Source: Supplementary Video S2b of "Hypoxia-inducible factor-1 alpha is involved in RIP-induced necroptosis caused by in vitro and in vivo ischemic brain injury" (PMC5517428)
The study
The authors model ischemic stroke in cultured mouse hippocampal HT-22 neuronal cells by oxygen-glucose deprivation (OGD: glucose-free medium, 95% N2 and 5% CO2) followed by reoxygenation in normal medium, and in mice by artery occlusion. They study how cells die and which proteins are involved.

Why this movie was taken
It is part of choosing a reoxygenation time for the cell model. It shows cells after OGD (14 h according to the text), returned to oxygen and glucose, with no drug mentioned; a companion movie shows cells never deprived. Imaging is label-free digital holographic microscopy (HoloMonitor M4) at 37 °C, in a single tilted 3D view. Colour and relief show height according to the printed bar, from 0.47 µm (black/dark red) to 4.20 µm (yellow). The horizontal scale spans 215.5 µm. No clock is printed. The methods give one image every 20 min and the caption says 12 h; the file has 30 frames, so exact timing is unsure.

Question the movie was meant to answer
Do the shape, height and number of cells change during reoxygenation after OGD, and if so, when?

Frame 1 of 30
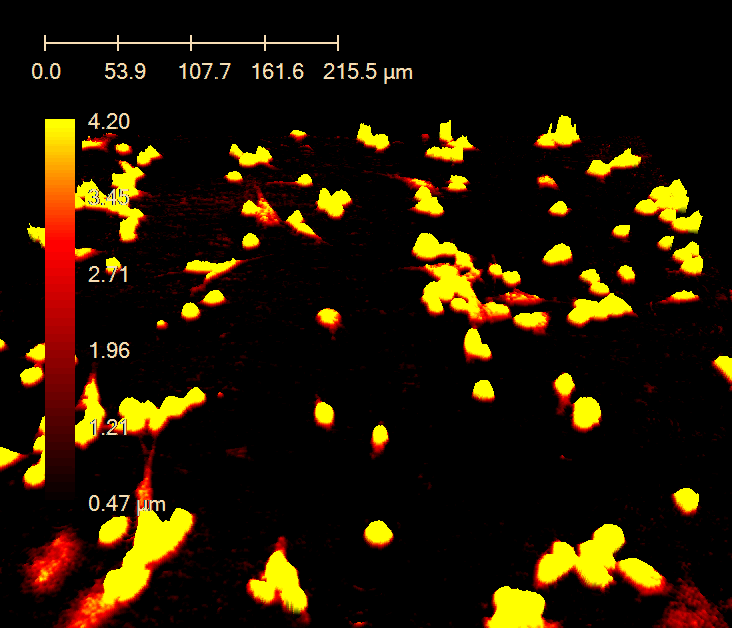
HT-22 cells are an immortalised mouse hippocampal line that normally lies flat on the dish, spindle-shaped or polygonal, with short processes held out by actin, microtubules and integrin adhesions. Maintaining that shape and the ion gradients that set cell volume takes ATP. Fourteen hours without oxygen and glucose stops oxidative phosphorylation and starves glycolysis, so ATP falls, pumps slow and adhesions probably weaken. Returning both fuels can restart the mitochondria, but in other ischemia models it also brings a burst of reactive oxygen species and calcium overload. The movie asks whether these cells recover or go on to die.

At the start most cells are already compact: many are rounded and isolated, others are packed into clumps, and about 60% of the cell-covered area reaches the 4.20 µm ceiling of the height scale, so any further swelling would be hidden. In the companion movie of undeprived cells, most begin as spindles and only about a fifth of that area is at its ceiling. A minority here remain spread, with low, thin margins, and a few keep slender processes, including one running between two clumps at the near left. Wide bare substrate separates them, though earlier cell loss cannot be judged from one frame. The rounding fits retraction under energy stress, but cells filmed during 16 h of deprivation mostly stay spread in connected networks, so the medium exchange and handling at reoxygenation may have added to it. Height comes from optical phase, so it cannot by itself separate living cells from dead ones.

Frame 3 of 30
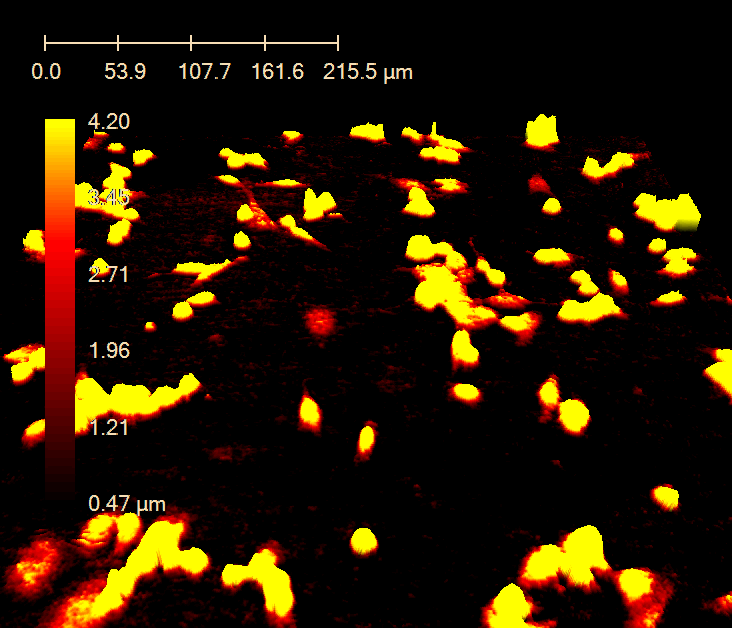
At least some of the cells still have a working cytoskeleton. The cell bridging the two near-left clumps first draws its forked process into a single strand while its body thickens. The strand is then gone, and a taller, rounded body, probably the same cell, sits beside the nearer clump. That order suggests its far adhesions released and actomyosin pulled the process in, which could be either migration or continued retraction. In the clump behind it, the cells close a gap and form a continuous chain, and a thin process appears beside the large central clump.

One isolated, rounded cell in mid-field drops early from the height ceiling to a low, diffuse profile while its footprint widens about 1.7-fold. Height lost as area is gained, without a fall in their product, fits early respreading better than a failed membrane leaking dense cytoplasm, although the clipped starting height hides part of the balance. Most other cells remain compact, with no clear change in number; the whole field slides during these frames, so cells appearing at one edge are not new cells. Neither recovery nor death dominates yet.

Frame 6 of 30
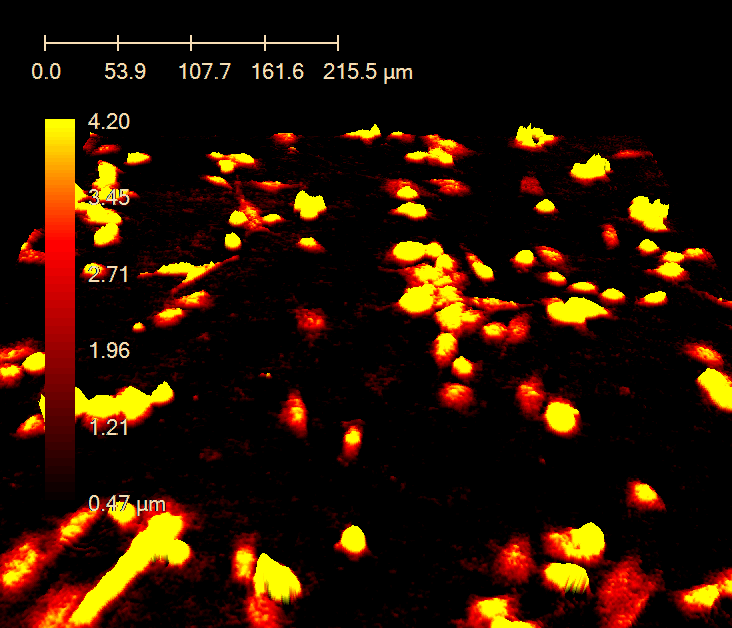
Many HT-22 cells are now losing optical height and coming apart from one another, but not all of them. Several isolated cells in mid-field, including one of the pair to their left, drop from the height ceiling to low, grainy profiles, mostly between frames 3 and 5; the other member of that pair still keeps a tall core. Neighbouring rounded cells stay tall, which argues against a simple shift in baseline. Cells that lower also widen, reaching about 1.5 to 2 times their starting footprint. They are probably starting to respread as adhesions and actin recover, although water uptake or loss of dry mass, which lower refractive index and read as lower height, could contribute.

Several fused-looking bodies resolve into separate cells, both in the central clump and around it, probably as contacts loosen or overlapping cells slide apart. More outlines therefore need not mean proliferation. A cell at the edge of that clump lengthens toward the clump on its right, so its cytoskeleton probably still works. The cell that dropped first stays low but keeps its widened footprint and puts out short points at its margin, which supports respreading for it.

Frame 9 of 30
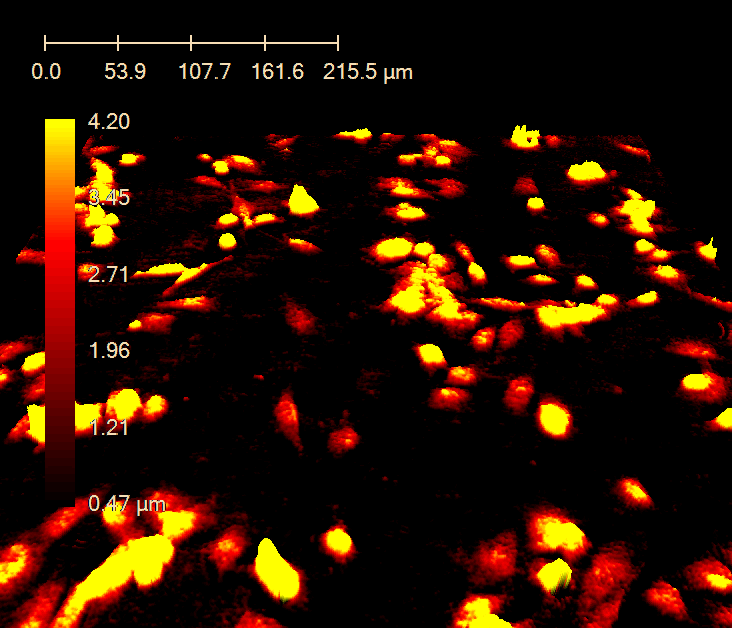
Some HT-22 cells are rearranging and regaining polarity, which requires working actomyosin and therefore some ATP. A cell at the near end of the central clump pulls free by frame 7, rounding into a compact, tall body, and two cells separate from the left-hand chain by frame 8. A mid-field cell already low at frame 6 draws out a pointed tail, which suits attachment and traction better than passive leakage. In the near-right group, a tall cell meets or overlaps its low neighbour, and the pair then shows a broad, thin margin, probably renewed spreading.

Near the right edge, one tall body resolves into two that move apart, one acquiring a low skirt. Late division could do this, but so could two touching cells separating.

Recovery is not uniform. Another mid-field cell loses its last tall centre with little widening, so its fate stays open, while a large round neighbour remains tall. No wave of cell loss is evident yet.

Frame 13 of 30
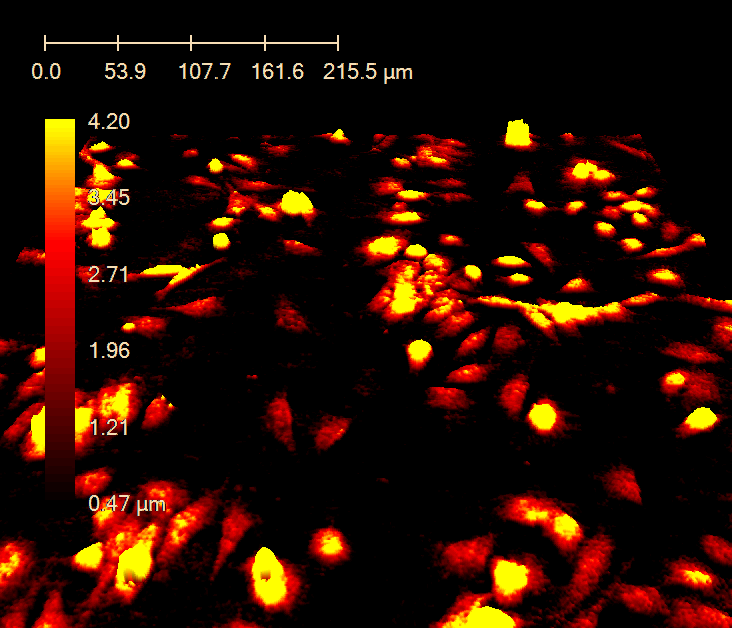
Respreading now looks like the main trend among the HT-22 cells. Adhesion and actin-driven protrusion have probably resumed as ATP returns, flattening the cell bodies. The large near-left mass loosens progressively into separate low, elongated cells, leaving only a few tall bodies. In the near-right group, two touching cells stretch into a lower arc. An isolated cell behind them loses its tall centre gradually while becoming broad and angular, and a low, roundish mid-field cell grows a pointed corner. Height loss paired with these shapes favours spreading over leakage, although phase alone cannot exclude some swelling or mass loss.

The central clump loosens too, and cells in the far-right cluster move apart, while neighbours around the right-hand clump lengthen into a near-continuous strand, so contacts are being rearranged rather than simply lost.

Several cells remain tall and rounded, including the large mid-field cell, so recovery is uneven. Pits in two tall near cells may be phase errors rather than vacuoles. No clear cell loss appears.

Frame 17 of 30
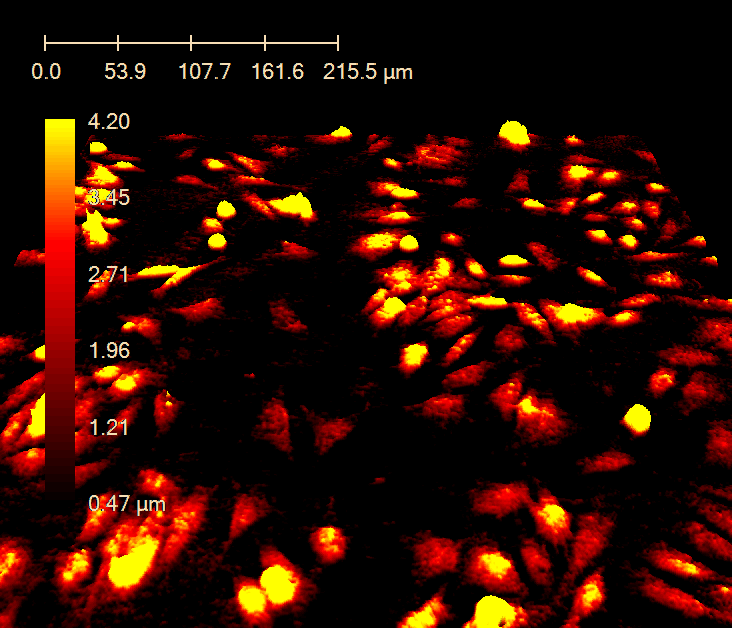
Respreading now reaches cells that had stayed rounded. The large mid-field HT-22 cell, tall since the start, flattens mainly between frames 13 and 16 into a broad, low body, leaving a small peak beside its neighbour. Height falling as footprint grows fits renewed adhesion and actin protrusion better than leakage. The near-right arc opens into two cells joined by a thin bridge, and the strand around the right-hand clump breaks into separate spindles, so contacts are loosening as cells flatten and move.

Other cells round up. The tall cell near the right edge travels toward mid-field, trails a tail through frame 16, then withdraws it and becomes a ball, as a migrating cell or one entering mitosis could. In the far field, a low star-shaped cell pulls in its points between frames 14 and 15 and stays compact and tall. Both changes need a working cytoskeleton, so tall and rounded does not mean dead.

In the near field, one tall body becomes two-lobed by frame 16 and two rounded bodies by frame 17. They are unequal in size, so separation of overlapping cells is at least as likely as cytokinesis. No clear cell loss appears.

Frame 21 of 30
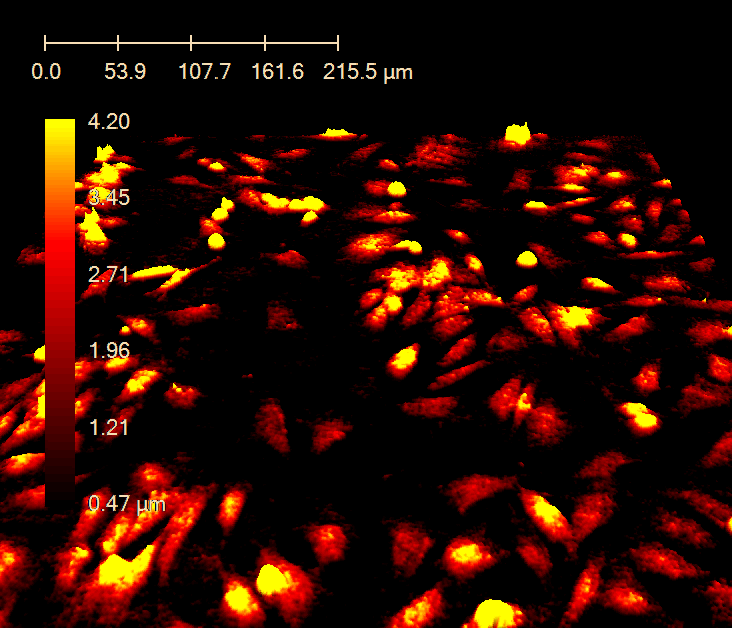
Two HT-22 cells have probably recovered enough to divide. The tall cell near the right edge stays round through frame 19, lengthens in frame 20 and pinches into two similar joined lobes by frame 21. In the far field, the star-shaped cell that had rounded at frame 15 stays a ball through frame 19, lengthens in frame 20 and is two adjoining bodies by frame 21. That shared order fits mitotic rounding, then spindle elongation and an actomyosin furrow, though without a DNA marker overlapping cells remain possible. The near-field pair looks less like a division: both bodies gain lower margins, but the right-hand one carries a broad, low shoulder, as several overlapping cells coming apart would.

Rounding alone does not mean division: a low cell beside the near-left mass contracts into a tall ball by frame 19, then stretches out again as what looks like one cell. That mass continues to open into aligned spindles.

Next to the dividing far-field cell, a tall body breaks into a row of small peaks at frame 20. This could be separating cells or fragmentation of a dying one. No widespread loss appears.

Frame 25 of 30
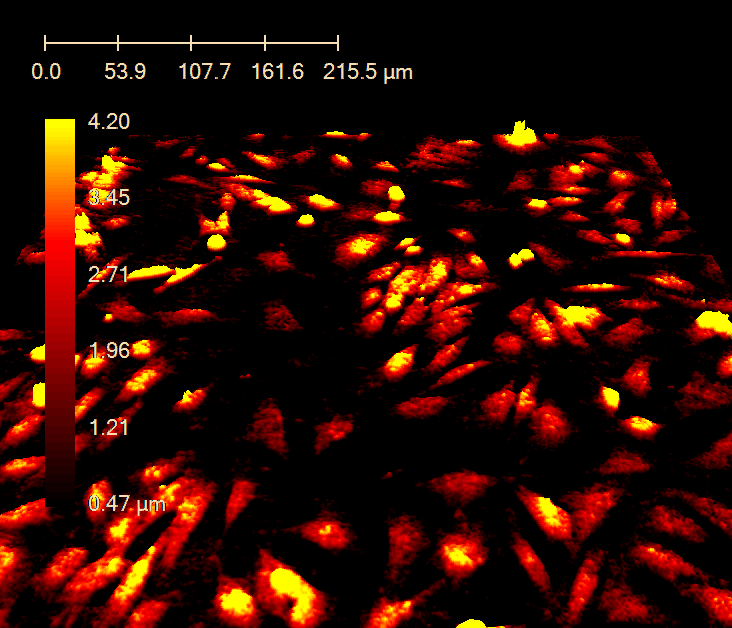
The right-edge HT-22 cell has now almost certainly divided. Its joined lobes separate by frame 22, keep moving apart at similar size, and by frame 25 one is lower and elongated, as expected when a daughter reattaches and rebuilds its adhesions. That makes simple overlap less likely. The far-field pair follows the same course, both bodies lengthening and lowering by frame 25. A third candidate, beyond the right-hand clump, has been a ball since about frame 18; it lengthens at frame 24 and pinches into two joined lobes by frame 25, which fits anaphase and cytokinesis better than fragmentation. Completing these steps would mean that some cells regained enough ATP to re-enter or finish the cycle.

Respreading continues too. The tall remnant of the near-left mass flattens, mainly between frames 22 and 23, and opens into aligned spindles. The far-field chain separates into elongated cells, favouring loosened contacts over fragmentation there.

Recovery remains uneven: several cells stay rounded, a low cell behind the left-hand group becomes tall at frame 23 and is low again by frame 24, and one small low cell beside that group contracts at frame 25. A tall body enters from the right edge after field drift has nearly stopped, so counts also reflect migration. No widespread loss appears.

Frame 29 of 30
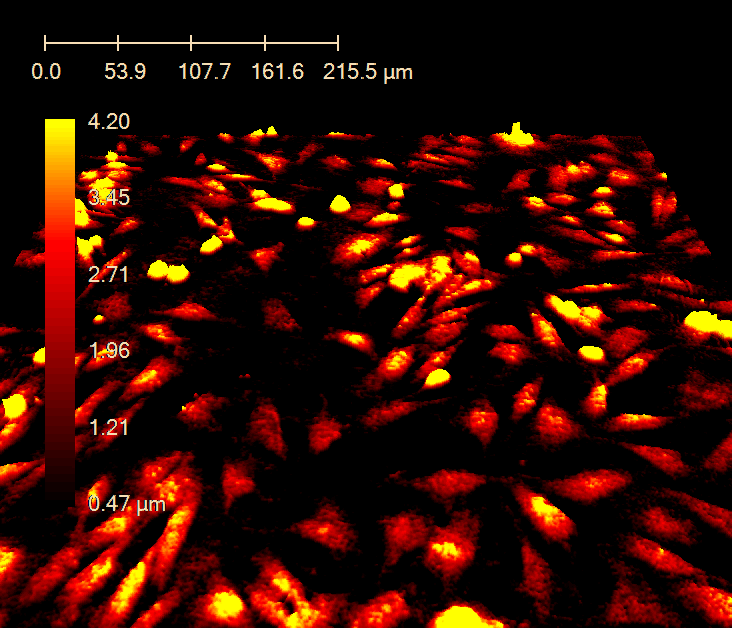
HT-22 cells that had respread now begin rounding again, while others keep flattening. Two neighbouring spindles left of the central clump contract in turn, one by frame 28 and the other by frame 29, so the resulting pair of tall balls is probably not one cell dividing. At frame 29, two low spindles near the central and right-hand clumps are each replaced by a compact, tall body. Mitotic entry, when adhesions disassemble and cortical actomyosin stiffens, could do this, but cells that contracted at frames 19 and 23 respread without dividing, so a passing contraction is as likely. Delayed detachment or death could look similar.

Both right-edge daughters are now lower and elongated, completing the reattachment expected after cytokinesis. The two lobes of the cell beyond the right-hand clump have moved apart to adjoining bodies, the farther one already lowering, so it very probably divided. In the near field, the larger right-hand body flattens and opens around a central gap, more like several overlapping cells spreading apart than one daughter, while its left-hand partner stays tall at its centre. The small cell that contracted at frame 25 is low and wider again.

Overall, height mostly falls through respreading, unevenly, with no widespread cell loss visible.

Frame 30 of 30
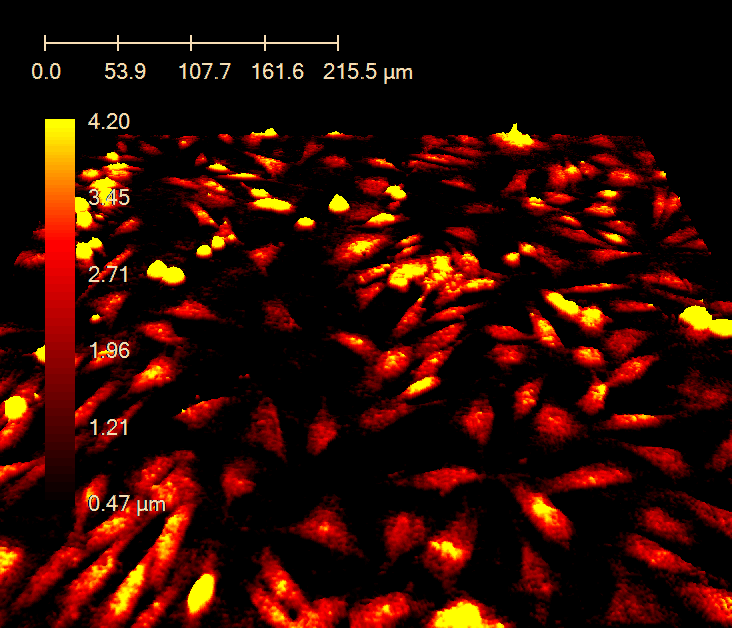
The two HT-22 cells that had rounded near the central and right-hand clumps relax within one frame, each still a single body: one stretches back toward a spindle but keeps a tall core, the other becomes low and broad. Such a quick reversal does not fit mitosis; brief actomyosin contraction, perhaps after partial loss of adhesion, fits better. In other cultured cells, losing part of the substrate adhesion is enough to trigger actomyosin-dependent rounding in interphase (PMC10165398). Death is unlikely for these two.

Other cells remain rounded. The neighbouring pair at left stays tall. Just behind it, a single tall body that had lengthened in frame 29 resolves into two small adjoining ones, the order expected of cytokinesis, though it had been round since the start and overlapping cells could separate this way. In the near field, a round cell with a low margin pulls in to a narrow, tall body, so its adhesions are probably letting go; its fate is unknown.

By the end, most cells are low, elongated and separate, where many began tall and clumped, and only about a tenth of the cell-covered area still reaches the height ceiling. Height loss here mainly reports respreading, probably supported by restored ATP. Likely divisions and migration both affect number, and no widespread loss is visible, although slower injury cannot be excluded.

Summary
HT-22 cells hold a spread shape by coupling integrin adhesions to ATP-dependent actin turnover. Deprivation starves that machinery, and restoring oxygen and glucose probably restarts it, although ATP was not measured. Times below assume 20-minute intervals, or a 12 h total in brackets.

At frame 1 most cells are compact, tall and often clumped, with about 62% of the cell-covered area at the height ceiling. Many isolated cells lose height mainly between frames 3 and 5, about 0.7–1.3 h (0.8–1.7 h), widening 1.5- to 2-fold by frame 6. Pointed tails and new margins follow by frame 9, about 2.7 h (3.3 h), and respreading is the main trend by frame 13, 4 h (5 h), when 21% is at the ceiling. The large mid-field cell flattens over frames 13–16. A right-edge cell lengthens, pinches and separates over frames 19–22, 6–7 h (7.4–8.7 h), and both daughters later reattach, so it almost certainly divided. A far-field cell (rounding at frame 15, two by 21) and one beyond the right-hand clump (round by 18, two lobes by 25) very probably did too. By frame 30, 9.7 h (12 h), most cells are low, elongated and separate, and 11% is at the ceiling. A minority remain or become round, and no widespread loss is visible.

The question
The movie answers partly. Shape and height clearly change: cells go from tall and compact (frame 1) through an early, patchy height drop (frames 3–6) to widespread low, spread bodies (frame 17), and elongated shapes persist to frame 30. Change is steepest in the first half and continues unevenly, while covered area grows about 1.6-fold.

Separate outlines rise from about 50 (frame 1) to over 90 (frame 17) and about 115 (frame 30), but number is less certain. Clumps opening, early sliding of the field, migration across the edges and divisions all contribute, so net proliferation is not established. Heights above 4.20 µm are clipped, and phase cannot report viability.

Undeprived cells in the companion movie start as spindles and show no such height loss: the share of their area at the ceiling stays at roughly 20–30% as they crowd together. The tall, compact start and its reversal are therefore not ordinary growth. Yet cells filmed during 16 h of deprivation stay mostly spread in networks, so handling at reoxygenation may share in the initial rounding. Choosing a reoxygenation time still needs death measurements; other HT-22 work found lower viability after 3 h of deprivation and 24 h of reoxygenation (PMC6791267), beyond this recording.

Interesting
1. Several spread cells turn tall for about one frame and then relax as single bodies: one beside the near-left mass (frame 19), one behind the left-hand group (frame 23) and two near the central and right-hand clumps (frame 29), of which one keeps a tall core at frame 30. Brief actomyosin contraction seems likely (moderate confidence), whether part of migration, partial adhesion loss or stress signalling. Faster imaging with an actin reporter and ROCK or myosin inhibition, compared with undeprived cells, would test this.

2. One near-certain and two very probable divisions fall between frames 20 and 25. Deprivation may have paused the cycle, with release upon refeeding; AMPK activation, a response to energy shortage, delays mitotic entry in other cells (PMC5892595). I am confident that division occurs, but not that it is synchronised. FUCCI and histone reporters, with EdU pulses, would show where cells stopped and whether they re-enter together.

3. The isolated mid-field cell that dropped by frame 3 widened 1.7-fold, put out points and stays low and angular to frame 30. That makes a thinly spread survivor more likely than a permeabilised remnant (moderate confidence). However, its height summed over area halves between frames 3 and 15, against about a quarter in two neighbours, so loss of dry mass is not excluded. Propidium iodide with a mitochondrial potential dye, followed in the same cell, would decide.

